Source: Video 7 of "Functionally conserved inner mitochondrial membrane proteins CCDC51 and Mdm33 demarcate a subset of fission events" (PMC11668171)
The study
The authors ask whether proteins inside mitochondria take part in mitochondrial division. They study the human inner mitochondrial membrane protein CCDC51 and the yeast inner membrane protein Mdm33, using depletion, overexpression and live imaging.

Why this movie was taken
It is one of three example movies (Videos 6-8) of live human U2OS osteosarcoma cells, otherwise wild type, transfected with GFP-CCDC51 (green; GFP inserted within the protein) and mito-mCherry (magenta; marks the mitochondrial matrix). Cells were chosen for low GFP-CCDC51 expression and tubular mitochondria. One panel shows both colours overlaid. Single-plane spinning disk confocal, 37°C, frames about 1 s apart; the printed clock runs from 0 to 116 s. Scale bar 3 µm. No drug or other treatment is described.

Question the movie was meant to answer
How is GFP-CCDC51 distributed along mitochondria over time, and does its distribution have any relationship in space or time to mitochondrial division?

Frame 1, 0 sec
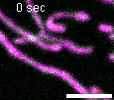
These mitochondria are double-membraned tubules in a living U2OS cell, and mito-mCherry fills their innermost compartment, the matrix. From other work, division begins where ER and actin help to narrow a tubule, and the dynamin Drp1 then assembles on the outer membrane and constricts it. The inner membrane must also be severed and resealed, and whether proteins inside the organelle help to do this is unclear. CCDC51 sits in that inner membrane, so the movie tests whether low-level GFP-CCDC51 is spread evenly or concentrates at particular places, and whether any such place later divides.

At the start the network is tubular and looks healthy, with no swelling or wholesale fragmentation. The long lower mitochondrion has unbroken matrix signal along its visible length, so no division is evident there yet. GFP-CCDC51 is weak and uneven along the tubules, with slight enrichment along parts of the long tubule's edge and at the free tip of one mitochondrion above it. The strongest overlap of the two markers lies where tubules cross, so it may simply be stacked signal rather than a true cluster. The hooked mitochondrion has a thinner, dimmer matrix stretch between fuller ends, which could be a constriction or a segment leaving the focal plane. One frame cannot link any of these places to division.

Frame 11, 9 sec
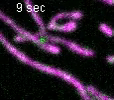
GFP-CCDC51 has now gathered into a compact focus where the descending tubule meets the crossing tubules. Unlike the earlier overlap at the crossing, this spot has little mito-mCherry, so stacked tubules alone do not explain it. The protein may be clustering in a narrow stretch of inner membrane holding little matrix, as expected at a constriction. The focus was not distinct two seconds earlier, however, so it must persist before it can be called a stable cluster. No tubule has visibly split there, and crowding hides which one carries it.

Above it, the hooked mitochondrion curls until its two ends nearly meet, probably through cytoskeletal pulling or membrane bending. Its thin upper arm stays continuous and fills out, which argues against imminent division there. Its bend and lower arm now show relatively more GFP-CCDC51 and less matrix signal than its lower tip, without a break. The tip enrichment noted at the start has faded, so that weak pattern was transient or noise.

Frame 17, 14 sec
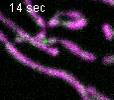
The GFP-CCDC51 focus has persisted and stayed at the same junction for about five seconds while the tubules around it shifted, so it now behaves like a genuine cluster in the inner membrane. The rearrangement also makes its position clearer: it lies between the lower end of the descending tubule and the near end of the tubule running away from the crossing. That second tubule's matrix has thinned into a small bead beside the focus, then a faint neck, then a full-width segment. The focus may therefore mark a constriction, but the neck beyond the bead has no comparable focus, and neither site has clearly separated.

The hooked mitochondrion's two ends now touch or overlap, closing it into a ring; matrix mixing, which would show fusion, cannot be judged. Its lower arm has lost much of its mito-mCherry near the bend, leaving a pale bridge relatively richer in GFP-CCDC51. This could be inner-membrane narrowing, or the arm tilting out of the focal plane.

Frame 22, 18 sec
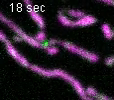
The GFP-CCDC51 cluster has lasted about nine seconds. It dimmed by roughly a third between 10 and 14 seconds, stayed low to about 16, and has now recovered close to its early brightness. Its intensity fluctuates rather than building steadily, through exchange of protein or small drifts in focus, so there is no net accumulation yet. The crossing tubule has lost matrix signal right beside the cluster: its body and rounded tip were joined by a full-width stretch four seconds ago, and now only a thinner, dimmer bridge links them, with about two-thirds of its earlier signal. This makes the crossing tubule a candidate carrier of the cluster, along with the two tubules considered before. The matrix may be thinning as the inner membrane narrows, but no clear gap shows that it has divided.

The descending tubule also has a dim neck above its terminal bead, and the neighbouring tubule's proximal part remains faint; neither neck carries a comparable cluster, so thinning and CCDC51 clustering are not strictly paired.

The ring-shaped mitochondrion's pale lower bridge has refilled with mito-mCherry, so it was probably a reversible thinning or tilt rather than a committed constriction.

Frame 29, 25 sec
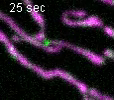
The GFP-CCDC51 cluster is now a lasting structure, about 16 seconds old and still held at the junction, but no division has followed. The crossing tubule's matrix looks more even out to its tip, yet the bridge beside the cluster has not refilled: its mito-mCherry is about as weak as at 18 seconds, and the contrast has softened because matrix has left the tubule's body and tip bead. The bridge is therefore a sustained thin stretch, or one lying slightly out of focus, and it has neither broken nor recovered. A cluster of this age does not by itself mean that the nearby membrane divides at once.

The crossing tubule's tip has meanwhile lengthened from a bead into a curved arm that reaches the neighbouring tubule, enclosing a small gap, and its matrix has probably spread along this arm. That neighbour's neck has evened out as its distal part thinned and moved outward, probably because motors are pulling it and matrix is redistributing. Whether the arm has fused with it or only overlaps cannot be told. The descending tubule keeps its narrow neck, just above the cluster rather than at it.

The ring-shaped mitochondrion has moved up to a small neighbour, without clear merging.

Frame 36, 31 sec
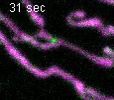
The GFP-CCDC51 cluster, now about 22 seconds old, has moved with the membrane rather than staying at a fixed spot in the cell. It shifted outward as the descending tubule's lower end stretched from a bead into a short arm. The gap beyond the cluster closed and a new one opened behind it, between this arm and the crossing tubule. The crossing tubule now curves below the cluster with continuous matrix signal, making it a less likely carrier than I suggested at 18 seconds. The cluster more probably sits where the descending arm meets the neighbouring tubule. Little mito-mCherry lies at the cluster itself, with matrix on both sides, which fits a narrow bridge or two abutting ends.

No division is evident there. The neighbour's distal end kept moving outward while its middle thinned, probably under motor pulling, and the descending tubule's neck remains narrow; neither place has a comparable cluster.

The ring has reopened into a hook, so its ends had probably only touched or overlapped. Its thick end now meets the small neighbour, but fusion is unproven.

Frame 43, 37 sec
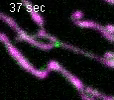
The GFP-CCDC51 cluster, now about 28 seconds old, sits where three matrix-filled arms converge: the descending arm, the crossing tubule's end and the thin neighbouring tubule. The crossing tubule's matrix passed below the cluster at 31 seconds but now stops at it, so I discounted that tubule as a carrier too soon. Beyond the cluster, the neighbour has lost mito-mCherry along much of its length as its distal end moved outward and met another mitochondrion. Stretching has probably drawn it thin and pushed matrix toward the end. A faint thread still reaches the cluster, so division is not yet shown.

The long lower mitochondrion has buckled more sharply. Matrix has gathered at the crest and in the trough, with a narrower, dimmer stretch between them. A weak GFP-CCDC51 patch has just appeared in the inner angle of this bend; it may be a new focus, but it must persist to count.

The hook's upper arm has shortened into a bead, still joined by a dim bend without a comparable focus.

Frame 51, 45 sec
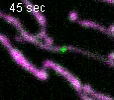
The GFP-CCDC51 cluster, now about 36 seconds old, sits in line between two matrix-filled tubules: the crossing tubule, whose end has been drawn into a pale stalk reaching it, and the thin neighbour beyond. The descending arm let go near 41 seconds and recoiled into a bead, while the cluster continued outward without it. That arm and the neighbour looked like one tubule before the cluster formed, so this release could itself be a first division at the cluster, or only the freeing of an end that touched it; overlap prevents a choice. The cluster and stalk moving outward together suggest a physical link under tension, probably from motor pulling on the neighbour. Little mito-mCherry lies at the cluster, but matrix reaches both sides, so division between these two is still unproven. The descending tubule's neck remains dimmer than the tubule on either side.

The weak patch in the long mitochondrion's bend was gone within about a second, so it was not a stable focus, although a dim, narrow bridge persists there.

The hook has straightened, leaving its terminal bead beyond a dim stretch. Matrix signal there is under half that of the tubule but well above background, so a thin bridge is likelier than division, and no comparable CCDC51 focus marks it.

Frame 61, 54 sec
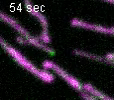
The mitochondrion has most likely divided at the GFP-CCDC51 cluster. Crossing tubule, cluster and thin neighbour were still in line at 47 seconds; by 48 seconds a dark gap had opened just beyond the cluster. The crossing tubule recoiled quickly, carrying the cluster back about 0.35 µm within a second on its new tip, while the neighbour's end drew back only slightly, as expected when a bridge under tension breaks. The gap persists and widens as the tip swings away, so a brief focal dip is unlikely. About 45 seconds old, the cluster preceded the split and has stayed on one daughter for about six seconds. Because three arms met here earlier, release of two tethered ends is not fully excluded. The timing links CCDC51 to the site but does not show that it cuts the membrane.

The hook's dim bridge has refilled with matrix, confirming that it had not divided. The long mitochondrion's bend remains narrow, with a rounded crest and no lasting focus; its matrix signal stays at about half that of the tubule, so it is probably still connected.

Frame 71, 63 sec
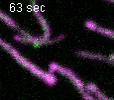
The division at the GFP-CCDC51 cluster has held: about 15 seconds after the split, the neighbour's end remains nearly in place across an open gap, and the two daughters have not rejoined. This strengthens the case for division over a brief loss of focus. The cluster, now about 54 seconds old, outlasted the split and kept to the crossing tubule's side. It stayed at the tip until 56 seconds, then drew back to the junction with the descending tubule. It almost vanished in a single frame at 62 seconds and returned, more likely a dip out of focus than real loss.

From 58 seconds a thin matrix-filled arm extended past the cluster, reached its greatest length near 61 seconds, then shortened and filled out. Motors probably pulled it out. Meanwhile the crossing tubule behind the junction thinned to about a third of its matrix signal at 62 seconds and has begun to refill. Pulling on the arm may have stretched the crossing tubule, or both may have tilted; overlap hides which tubule made the arm.

In the long mitochondrion's bend, matrix again bridges crest and trough, so the narrowing there probably never completed a division, though touching ends could look alike. A faint GFP-CCDC51 patch on the descending tubule's bend is too new to count.

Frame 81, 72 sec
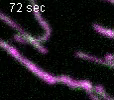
The GFP-CCDC51 cluster is losing its compact form after the division. It spread along the tubule's edge at 64 seconds and dimmed by 65. Apart from weak spots at 66 and 69 seconds, its place is now taken by a diffuse, CCDC51-rich stretch overlapping matrix. The protein may be dispersing through the inner membrane, though defocus or stacked tubules could contribute. Bleaching is an unlikely cause, because GFP signal elsewhere hardly fell over these seconds. The arm beyond it has swung round into line with the crossing tubule, making that tubule its likelier source. The division gap remains open about 24 seconds after the split.

The long mitochondrion has straightened, mostly after 65 seconds, probably as pulling or relaxing tension undid the buckle. Its two sides moved together, joined by continuous matrix signal, so its narrowing most likely never divided; a slightly narrow bridge remains. That contrasts with the cluster-marked site: bending and thinning alone did not lead to division here.

The patch on the descending tubule did not last, and a faint one under the long mitochondrion is too new to count.

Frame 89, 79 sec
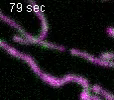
The two daughters are approaching each other again, mainly because the arm beyond the old division site has sent out a new thin extension. By 74 seconds a faint thread reached from its tip toward the neighbour; it touched or nearly touched the neighbour at 78, then filled with mito-mCherry. The neighbour's end also moved inward. Motors probably pulled the thread out, with matrix following. A narrow dark gap remains, so fusion is not shown. Because the thread grew across a previously empty gap, it is probably new, not a bridge that survived the split.

The crossing tubule thinned sharply behind the junction from 74 to 77 seconds, while the thread was extending, then refilled by 79, with no lasting GFP-CCDC51 cluster at that narrowing. The same stretch thinned when the arm was drawn out near 61 seconds, so the pull that extends the tip probably stretches the whole tubule reversibly, though tilt could contribute. CCDC51 remains diffuse near the junction; a patch beneath the arm's base is too new to count.

The long mitochondrion has bent again as its distal part swung downward. Its former narrow bridge is now nearly full width, further evidence that it never divided. The faint patch beneath it did not persist.

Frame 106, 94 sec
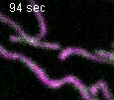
The two daughters have come close enough to touch but show no sign of fusing, about 45 seconds after the split. The neighbour's end grew or was drawn inward, thickened with matrix, and by 91–94 seconds curled beneath the arm's tip instead of joining it end to end. The arm meanwhile drew back slightly and its thin extension filled out. Two ends that slide past each other are separate, which further supports a completed division, though contact could still lead to fusion.

GFP-CCDC51 has not rebuilt a lasting cluster. The patch beneath the arm's base was gone by 81 seconds, and the spot on the neighbour's side at 91 seconds had vanished by 94. A spot at the junction at 91 has merged into diffuse signal where tubules overlap. Brief foci are therefore common, and the long-lived one before the split remains the exception.

The long mitochondrion stays continuous as its distal bend relaxes. The short stub behind the junction now ends in a bead beyond a paler, relatively CCDC51-rich neck, without a break.

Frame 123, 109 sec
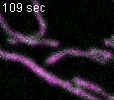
The two daughters are now moving independently, about a minute after the split, so division has held and their contact has not led to fusion. The neighbour's matrix-rich end slid beneath the arm's tip and on toward the long mitochondrion. Its far end also came inward, so the whole organelle probably shifted, perhaps along microtubules. Between 107 and 109 seconds its end stretched slimmer, and a clear gap again separates it from the arm.

GFP-CCDC51 still forms no cluster like the one before the split. It stays diffuse around the junction, with weak spots there lasting only a few seconds near 99, and the stub's bead has lost much of its mito-mCherry, through matrix movement or tilt.

The long mitochondrion straightened by about 104 seconds. A pale, relatively CCDC51-rich stretch in its trough at 99 refilled by 102: another reversible thinning. The folded mitochondrion beside it also opened out. GFP-CCDC51 near its free end does not stand out as a lasting focus, and neither tubule has divided there.

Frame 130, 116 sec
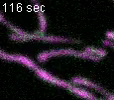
The two daughters end the movie as separate mitochondria, about 68 seconds after the split. The crossing tubule's arm shortened slightly and tilted up by 113 seconds, then shot outward by 116, drawing its end into a thin, pale tip with little matrix, probably under motor pulling. The neighbour slid inward beneath it, so the two now lie side by side with an open gap and no sign of fusion.

GFP-CCDC51 is slightly enriched where the descending tubule's base meets the crossing tubule: a patch from about 113 seconds narrows to a small, matrix-poor spot by 116. It is only about a quarter as bright as the earlier cluster was within its first second, and no brighter than the brief spots that came and went, so it cannot yet be called a cluster, and its outcome is unseen. The CCDC51-rich edge on the crossing tubule at 114 seconds lasted one frame, probably because the tubule moved between colour exposures.

Overall, one persistent cluster preceded the movie's one convincing division, while several thinnings without one reversed. That supports an association, not proof that CCDC51 drives scission.

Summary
Mitochondria in this U2OS cell form a mobile tubular network that stretches, bends and occasionally divides. Division requires the inner membrane, where CCDC51 sits, to be severed along with the outer one. At 0 s GFP-CCDC51 was weak and uneven. By 9 s it had formed a compact, matrix-poor focus where several tubules met. The focus persisted, fluctuating in brightness, and moved with the membrane. A descending arm let go of it near 41 s, and by 45 s it sat in line between the crossing tubule's pale stalk and a thin neighbour, which was probably being stretched by motors. Between 47 and 48 s a gap opened just beyond it and the crossing tubule recoiled, carrying the cluster on its new end: the movie's one convincing division. The cluster dispersed from about 64 s. The daughters approached at 79 s and touched or nearly touched by 94 s, but remained separate at 116 s. Elsewhere, thinned stretches in the long and hooked mitochondria, and in the crossing tubule at 62 and 74–77 s, refilled without dividing. A faint CCDC51 spot at 113–116 s was no brighter than other brief ones.

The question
The movie answers this partly. GFP-CCDC51 is mostly faint and uneven along mitochondria, but can concentrate in a persistent focus; other foci were weaker and brief. The distinct focus is absent at 0 s, present from 9 s, and clear at 25 and 45 s. It preceded the 47–48 s split by nearly 40 s, lay at the division site, and stayed with one daughter until about 64 s. The open gap at 79 s and the displaced daughters at 116 s support real division. This is a close link in space and time, but a single event. Three overlapping tubules leave release of tethered ends possible, and the arm's release at 41 s could be either that or an earlier division. The companion Videos 6 and 8 show the same order on tubules without such a crossing at the site: a focus visible for almost a minute or more, then a split beside it. All three were chosen as examples, so they do not give a frequency, and nothing here tests whether CCDC51 causes scission.

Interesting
1. The cluster stayed on one daughter, then spread out. In Video 8 it likewise stayed on one new end for over 30 s; in Video 6 it was gone within a few seconds. The assembly may lie to one side of the cut and disassemble once its work ends. I am fairly sure of the retention, less of the dispersal, since defocus could contribute. Volumetric imaging of many divisions, with photobleaching of clusters, would test this.

2. Matrix thinning without a lasting cluster reversed, as in the long mitochondrion's bend between 45 and 79 s. Reversible constriction of the inner compartment is known from neurons and other cells, where it is associated with later division [PMC5472732]. Narrowing alone may not commit a tubule to division. Confidence is moderate, because tilt can mimic thinning. Inner- and outer-membrane markers with labelled Drp1 in super-resolution volumes could separate these.

3. The split followed stretching and ended in recoil, so tension may help break a prepared site. The crossing tubule later thinned twice as its tip was drawn out, without a cluster there, and did not break. The recoil is clear; its role is a guess. Microtubule depolymerisation or motor inhibition could show whether clusters still form but divide later, and optical-tweezer pulling could test whether force speeds division at clusters.

